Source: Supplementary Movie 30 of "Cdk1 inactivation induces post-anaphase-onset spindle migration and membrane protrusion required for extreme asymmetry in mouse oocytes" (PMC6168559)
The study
The authors film live mouse oocytes, removed from their follicles and cultured, at high time resolution around anaphase of meiosis I. They study how the spindle, the chromosomes and the oocyte membrane behave as the cell divides into a large oocyte and a small polar body.

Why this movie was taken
It is the example of an untreated oocyte whose spindle lies at the cortex with its long axis perpendicular to it (within 10°) at anaphase-onset, for comparison with oocytes whose spindles have other orientations or positions. Single panel: brightfield view of the oocyte merged with a maximum projection of confocal fluorescence. Green is the spindle (microtubules, probably SiR-Tubulin dye); red is chromosomes (probably tagged histone H2B), yellow where they overlap green. Frames are 5 min apart; the printed clock is hours:minutes relative to anaphase-onset, from -00:20 to 02:10. No scale bar is visible in the frames seen.

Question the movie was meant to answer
How do the spindle, chromosomes and membrane change over time in this oocyte, and where and when does the membrane furrow?

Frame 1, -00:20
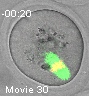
This is a mouse oocyte completing meiosis I, a division that must separate homologous chromosomes while discarding half of them in a tiny polar body. Its spindle, built without centrioles, holds 20 bivalents, each a pair of homologues joined by crossovers and cohesin. In mouse oocytes generally, actin carries the spindle from the centre to the cortex before anaphase, and a second, faster movement after anaphase-onset takes half of it into a membrane protrusion (PMC7341875). APC/C triggers loss of securin and cyclin B, freeing separase to cut arm cohesin. Chromatin near the cortex also signals through Ran to remodel overlying actin and myosin, and the anaphase spindle helps position the furrow. The experiment asks how spindle, chromosomes and membrane coordinate when the spindle starts end-on to the cortex, and where and when the membrane furrows.

Twenty minutes before anaphase, the oocyte is in late metaphase I, with pre-anaphase migration largely done: the barrel-shaped spindle lies well off-centre, roughly perpendicular to the nearest cortex, its outer pole only a narrow gap from the membrane and its inner pole reaching toward the granular central cytoplasm. The chromosomes form one compact mass across the spindle's middle, so no homologue separation is visible. The oocyte is slightly drawn out on the spindle side, possibly reflecting local cortical mechanics, but its membrane is smooth, with no furrow or polar body.

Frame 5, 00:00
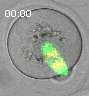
The oocyte crosses from metaphase into anaphase I within one 5-minute step. The chromosomes hold a single plate in a steady spindle until 00:00, when they form two masses along the spindle axis, with some chromatin still bridging them along one flank. Separase has probably cut arm cohesin, letting kinetochore fibres pull homologues apart; abrupt onset fits switch-like APC/C activation. The spindle lengthens by about a sixth in the same step, so pole separation contributes to this first movement as well.

The cortex responds at once: membrane over the outer pole swells into a shallow cap, with shoulders at its base, while the rest of the oocyte rounds up. The tip of the spindle already reaches into the cap, though both chromosome sets remain in the main body, so this step cannot show whether spindle or cortex moves first. The outer pole has not advanced relative to the cell's centre, which suggests that the cortex draws back around it. In other mouse oocytes the migrating anaphase spindle is held to push out the protrusion (PMC7341875), whereas in meiosis II eggs the cortical cap can protrude without microtubules and needs myosin II (PMC3179692). These first indentations ring the spindle's outer end, not its midzone.

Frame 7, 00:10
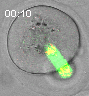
The oocyte is delivering one homologue set into the future polar body by two motions: chromosomes move to the poles, and the spindle as a whole moves outward. By 00:05 the chromatin bridge has cleared, and by 00:10 the gap between the sets has roughly doubled while the spindle gains only about a twentieth more length. Each set now lies about half as far from its pole as at 00:00. Anaphase A, in which shortening kinetochore fibres draw homologues poleward, therefore probably dominates, leaving a chromosome-free microtubule midzone.

Translocation comes mainly after 00:05. Until then the outer chromosomes remain in the main body; by 00:10 both poles have moved outward relative to the cell's centre, by roughly a tenth of its diameter, and the outer set lies inside an enlarging protrusion with the spindle still end-on. Other mouse oocytes show the same burst, an eightfold rise in spindle speed within about 10 minutes of anaphase-onset that is needed for the protrusion to form (PMC7341875). Because both poles move together, elongation alone cannot explain it; actin-driven pushing, cytoplasmic flow or cortical squeezing could, perhaps permitted by falling Cdk1 activity.

The neck now crosses just inside the outer set, well short of the midzone. The main body also recedes from the neck, possibly as the protrusion presses on the zona.

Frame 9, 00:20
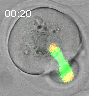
The oocyte is moving from chromosome separation to building a central spindle, while the neck of the protrusion works inward along the spindle. The homologue sets are now roughly a third farther apart and capping the two ends, with more of the gain before 00:15. The spindle lengthens by only a few per cent while each set closes much of its remaining distance to its pole, so anaphase A probably still contributes most, with some anaphase B sliding.

The midzone narrows from 00:15 and has a clear waist by 00:20, halfway between the sets. Antiparallel bundling by proteins such as PRC1 and kinesins probably draws it in, because the waist still lies inside the main body and the furrow on one flank remains well away from the spindle. The outer set advances into a growing protrusion while the inner set settles slightly deeper. About a third of the spindle now lies outside the oocyte's main body, and the neck crosses about three-quarters of the way from the inner to the outer set, so it has not yet reached the midzone. It remains broad and lopsided, close to the spindle on one side only. Flattened main-body shoulders suggest continued cortical contraction, perhaps resisted by the zona.

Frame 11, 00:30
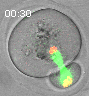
The oocyte is now in true cytokinesis: the furrow closes around the central spindle, and cleavage is settling at the midzone. Membrane clefts advance from both flanks, with the lagging side catching up by 00:30, and converge on a spindle waist that has thinned further. The ring is probably compressing bundled midzone microtubules, guided by centralspindlin–Ect2–RhoA signalling as in other dividing cells. Microtubules still cross the neck, so abscission has not happened.

Homologue separation gains only about a tenth by 00:25, then plateaus, so anaphase movement is largely finished before ingression is. The outer set flattens against the polar cortex at 00:25, then becomes more compact by 00:30 as the polar body enlarges and rounds. Tubulin signal hazes into its cytoplasm but overlaps the inner chromosomes less, perhaps reflecting unequal microtubule reorganisation at the two poles.

The main body's flattened shoulders round up by 00:25, suggesting that broad cortical contraction relaxes as contractility concentrates in the ring.

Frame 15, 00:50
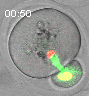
The oocyte is turning its central spindle into a narrow midbody-like bridge, while the half-spindle inside the polar body collapses. The furrow gradually tightens around the midzone until only a slim microtubule bundle crosses an otherwise nearly complete membrane partition. This fits ring constriction compacting antiparallel microtubules, but abscission is not yet evident.

The two halves now diverge. Through 00:45 the outer chromosomes stay near the polar cortex, where they spread again at 00:35–00:40, so the compaction I noted at 00:30 was transient. By 00:50 they have jumped back toward the neck as a broad oval, roughly halving their distance from it, as tubulin signal spreads through the polar-body cytoplasm. Outer microtubules have probably depolymerised or lost cortical anchorage, though chromosome rotation could also contribute. The homologue sets are therefore closer, without anaphase itself reversing.

The oocyte's own half-spindle narrows but keeps nearly its length, holding a rounded, compact chromosome set at its inner end. Microtubule stability thus probably differs between the two compartments.

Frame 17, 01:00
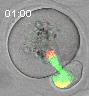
The polar body's chromosomes swing about the midbody-like bridge with their microtubules still attached, while the oocyte's half-spindle and its rounded chromosome set barely change. By 00:55 the outer set has moved from near the neck to the polar-body cortex on one flank, trailing a dense tubulin array. By 01:00 it has travelled along that cortex to lie roughly opposite the bridge, bent into a V, with microtubules fanning from the neck to reach it. Tubulin haze thins in the rest of the polar body.

This weakens my 00:50 reading of half-spindle collapse: the array may instead have been tilted, so that the maximum projection shortened the apparent distance, or it shrank and then regrew. Cortical actomyosin flow probably drags the chromosomes, since the polar body also changes shape, becoming lopsided and angular, though microtubule pushing could contribute.

The bridge is the pivot of this swing, and microtubules still cross it, so abscission remains unseen. Its darker tone is mostly the furrow membrane showing through a saturated tubulin signal, so the movie does not show whether tubulin is denser there.

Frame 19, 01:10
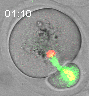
The polar body keeps churning its half-spindle about the bridge, while the oocyte's half-spindle holds its length but thins by roughly a seventh from 01:00, with its chromosomes still compact. By 01:05 the outer set has swung into the formerly tubulin-poor lobe, lying as a straight bar along its cortex at the end of a broad microtubule fan. By 01:10 it has left the cortex and forms an elongated ring with small gaps, one end close to the neck and surrounded by tubulin.

A ring of chromosomes around a spindle axis would look like this if the array tipped toward or away from the viewer. This second rapid return toward the neck therefore favours my tilt explanation for 00:50 over depolymerisation.

The polar body rounds at 01:05, then pushes out a tubulin-poor lobe on its opposite flank. Shifting actomyosin contraction probably drives both cytoplasm and chromosomes around this small compartment. Tubulin still spans the neck, so there is no clear abscission. The oocyte-side thinning probably reflects slow loss of midzone microtubules in the larger compartment.

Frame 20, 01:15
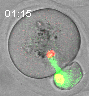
The polar body swings its half-spindle back across the bridge and reverses its own bulge. By 01:15 the outer chromosomes sit beside the neck in the flank that was tubulin-poor at 01:10. That flank has drawn in, while the opposite side extends into a new tubulin-poor lobe. Cytoplasm and chromosomes thus end up on opposite sides, as if cortical contraction on one flank squeezes fluid toward the other. Chromatin near the cortex might bias that contraction through Ran signalling, though the order of cause and effect is unresolved at 5-minute sampling.

The set now forms a broad oval with a small central gap, as a chromosome ring would seen closer to face-on, further supporting tilt over spindle collapse.

Microtubules still cross the neck, with no abscission visible. The oocyte's half-spindle pivots slightly and goes on thinning slowly, but keeps its length and compact chromosomes, so the churning remains largely confined to the polar body.

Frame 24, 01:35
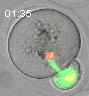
The polar body keeps throwing its chromosomes back and forth, while the oocyte holds its own set steady. From beside the neck, the outer set stretches into a bar by 01:20, reaches the far cortex at 01:25, returns to the neck as a gapped oval at 01:30, and is away again and more compact by 01:35. Five-minute sampling may miss further swings.

Membrane lobes come and go within single steps, as expected of blebs driven by actomyosin contraction. At 01:25 and 01:35, however, the lobe lies on the chromosomes' side, so the opposite-side arrangement I described at 01:15 is not a rule. Tubulin now forms a broad haze rather than a clear fan, so the outer array may be loosening after all; a tilting array alone explains this less well.

Microtubules still cross the neck, with no abscission visible, but the oocyte's half-spindle has thinned to about half its 00:30 width, so it is wasting gradually. The oocyte's chromosomes stay condensed, consistent with mouse oocytes entering meiosis II without interphase, though no new bipolar spindle has formed.

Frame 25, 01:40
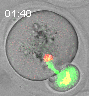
The polar body keeps redistributing its contents, again within one 5-minute step. The tubulin-poor lobe present on one flank at 01:35 has been absorbed into a smoother, more oval outline, and tubulin now fills that side. The opposite flank, previously filled with tubulin, has become a tubulin-poor crescent. An actomyosin-driven bleb retracting while cytoplasm flows across the compartment would produce this exchange, and it probably carries loosened microtubules along.

The outer chromosomes spread from a compact mass into a bent, irregular bar across the middle of the polar body. They remain embedded in tubulin haze, with no clear fan, which again fits a loosening array, though rotation could contribute.

The oocyte's half-spindle nearly keeps its length, and its chromosomes remain compact. They overlap tubulin slightly more, possibly through early meiosis II microtubule assembly, but one frame cannot establish that. A microtubule bundle still crosses the neck, without clear abscission.

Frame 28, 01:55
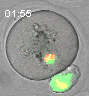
The oocyte loses its visible microtubule connection to the polar body and begins gathering microtubules around its own chromosomes. Its half-spindle, already thinned to about half its early width, narrows further near the neck by 01:45, then shrinks by 01:50 to a fine thread running from the neck to a short tubulin cap beside the chromosomes. By 01:55 the thread is gone, and a continuous membrane boundary runs between the two cells. Severing or depolymerisation could remove it. This clears the way for abscission but does not show it: in other mouse oocytes, midbody arms with ESCRT-III components remain at metaphase II, suggesting that the final cut comes after the second spindle forms (PMC10654508).

Tubulin increasingly overlaps the chromosomes, from about a third of their area at 01:40 to two-thirds by 01:55, while they stay condensed and spread slightly. This strengthens my tentative 01:40 reading of early meiosis II spindle assembly, probably Ran-driven, although no bipolar spindle is visible.

The polar body keeps blebbing: its tubulin-poor lobe switches flanks at every step, with tubulin and chromosomes displaced toward the other side. Its churning therefore does not seem to require the microtubule bridge as a pivot.

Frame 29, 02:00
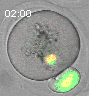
The polar body keeps blebbing without any visible microtubule link to the oocyte, switching its tubulin-poor lobe to the opposite flank once more. The lobe present at 01:55 has filled with tubulin by 02:00 while a new one swells on the other side, as expected if cortical actomyosin retracts one bleb and drives cytoplasm across into a weak patch elsewhere. The chromosomes shift the same way as the tubulin and spread into an elongated mass with small gaps. With tubulin diffuse around them and no fan, they are probably carried by the flow rather than pulled by a spindle.

The oocyte stays quiet by contrast. No microtubule thread returns, and the membrane boundary remains continuous, so loss of the thread was not a brief focus change; whether a midbody remnant still joins the cells cannot be seen. Its chromosomes stay condensed, with tubulin now covering about four-fifths of them and less left as a separate cap on the polar-body side. Microtubules are probably gathering around chromatin for meiosis II, though no bipolar spindle is visible.

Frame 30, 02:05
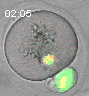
The polar body now has tubulin-poor cytoplasm at both flanks, instead of simply swapping it from one side to the other. The lobe present at 02:00 persists, with a curved contour just inside its edge that could be a membrane fold or cortex reforming beneath a bleb. Meanwhile tubulin withdraws from the opposite flank, leaving a clear crescent, and gathers into a band from the oocyte-facing membrane to the outer cortex. The chromosomes narrow into a steeper bar in that band, shifting slightly toward the older lobe. A new bleb opening before the old one retracts could explain this, so my 01:55 description of the lobe switching at every step no longer holds.

The oocyte's chromosomes are moving toward the cortex beneath the polar body, their distance from it having fallen by about a seventh since 01:50. In mouse oocytes generally, chromatin-induced cortical actin draws chromosomes to the cortex through cytoplasmic streaming (PMC8448345), which could act here. They form an elongating band with tubulin over them, a distinct cap toward the polar body and traces opposite; two-sided tubulin is too faint to call a bipolar meiosis II spindle. The membrane boundary stays continuous, with no microtubule thread.

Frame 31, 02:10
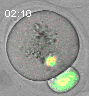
The polar body relaxes out of its two-lobed state, and its contents spread back across it. The inner contour and separate lobe seen at 02:05 are gone, leaving one smooth oval. Tubulin re-enters both flanks, with only thin pale margins left, as expected if blebs are reabsorbed and cytoplasm mixes; another swing could still follow. Its chromosomes turn from a steep bar to lie roughly parallel to the oocyte boundary, loosening into a gapped oval with a small cluster set apart. That gapped shape appears here without a clear spindle, so my use of it at 01:10 and 01:15 as evidence for tilt was weaker than I suggested.

The oocyte's condensed chromosomes continue toward the cortex, now about a sixth closer to it than at 01:50. They also elongate into a band about twice as long as wide, lying parallel to the polar-body boundary, with a tubulin cap on that side and a little on the other. This could be an early meiosis II plate forming, but part of the shape may come from the cap overlying chromatin, and no clear bipolar spindle is present by the movie's end. The membrane boundary stays continuous and the microtubule bridge has not returned since 01:55, though that alone does not prove abscission.

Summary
The oocyte divides asymmetrically by coupling chromosome separation, outward spindle movement and cortical remodelling. At -00:20 it was in late metaphase I, with its spindle end-on beneath smooth membrane. Homologue separation was first visible at 00:00, probably after separase cut arm cohesin; in the same step the spindle lengthened by about a sixth and the membrane over its outer pole bulged. The sets then moved most of the way to their poles while the spindle gained only about a further tenth in length by 00:20, and between 00:05 and 00:10 the whole spindle shifted outward. The furrow closed on the midzone by 00:30, leaving a slim microtubule bridge by 00:50. From then the polar body repeatedly blebbed and redistributed its chromosomes, probably through actomyosin contraction, while the oocyte's chromosomes stayed compact and its half-spindle thinned to about half its width by 01:40. The last thread was seen at 01:50 and was gone by 01:55; abscission itself was not resolved. Tubulin gathered on the oocyte's condensed chromosomes, which moved toward the cortex and formed a band, but no bipolar meiosis II spindle had formed by 02:10.

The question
The movie answers this clearly for sequence and location, within 5-minute sampling, but not for mechanism. The membrane first indented at 00:00, around the spindle's outer end rather than its midzone, as the chromosomes first separated. The protrusion then grew as the spindle moved into it, so the neck crossed just inside the outer chromosomes at 00:10 and about three-quarters of the way from the inner to the outer set at 00:20, still lopsided. By 00:25–00:30, with about two-fifths of the spindle outside the main body, both flanks converged on the thinned midzone. The bridge was slim by 00:50, and the boundary looked continuous from 01:55. Furrowing from both sides at the midzone is also usual in other control oocytes (PMC7341875). Force sources were not imaged, brightfield shows only one plane of the furrow, and one oocyte cannot establish the effect of spindle orientation.

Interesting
First, the bulge and the spindle tip inside it appeared in the same 5-minute step, before the main outward movement of the spindle. Other work credits spindle migration with pushing out the protrusion (PMC7341875), but meiosis II caps can protrude without microtubules (PMC3179692). Which leads here is unresolved. Faster imaging of F-actin, myosin II and microtubules, with acute myosin inhibition or microtubule loss at anaphase-onset, would test it.

Second, the polar body kept blebbing and moving its chromosomes, even after the bridge disappeared, while the oocyte cortex stayed smooth. Chromatin near the cortex may sustain contractility through Ran in so small a compartment. The motion is clear; its driver is a guess, and tilt could account for some apparent movement. 3D imaging with local myosin inhibition or disrupted Ran signalling would separate these.

Third, the oocyte's half-spindle thinned for over an hour, then its remnant was lost within about 10 minutes as tubulin gathered around its chromosomes and they drifted to the cortex. Rising Cdk1 activity might trigger the switch; I am confident of the timing, not the link. A Cdk1 reporter, a midbody marker and timed Cdk1 inhibition would test it, and a membrane marker would show whether abscission follows later, as suggested elsewhere (PMC10654508).

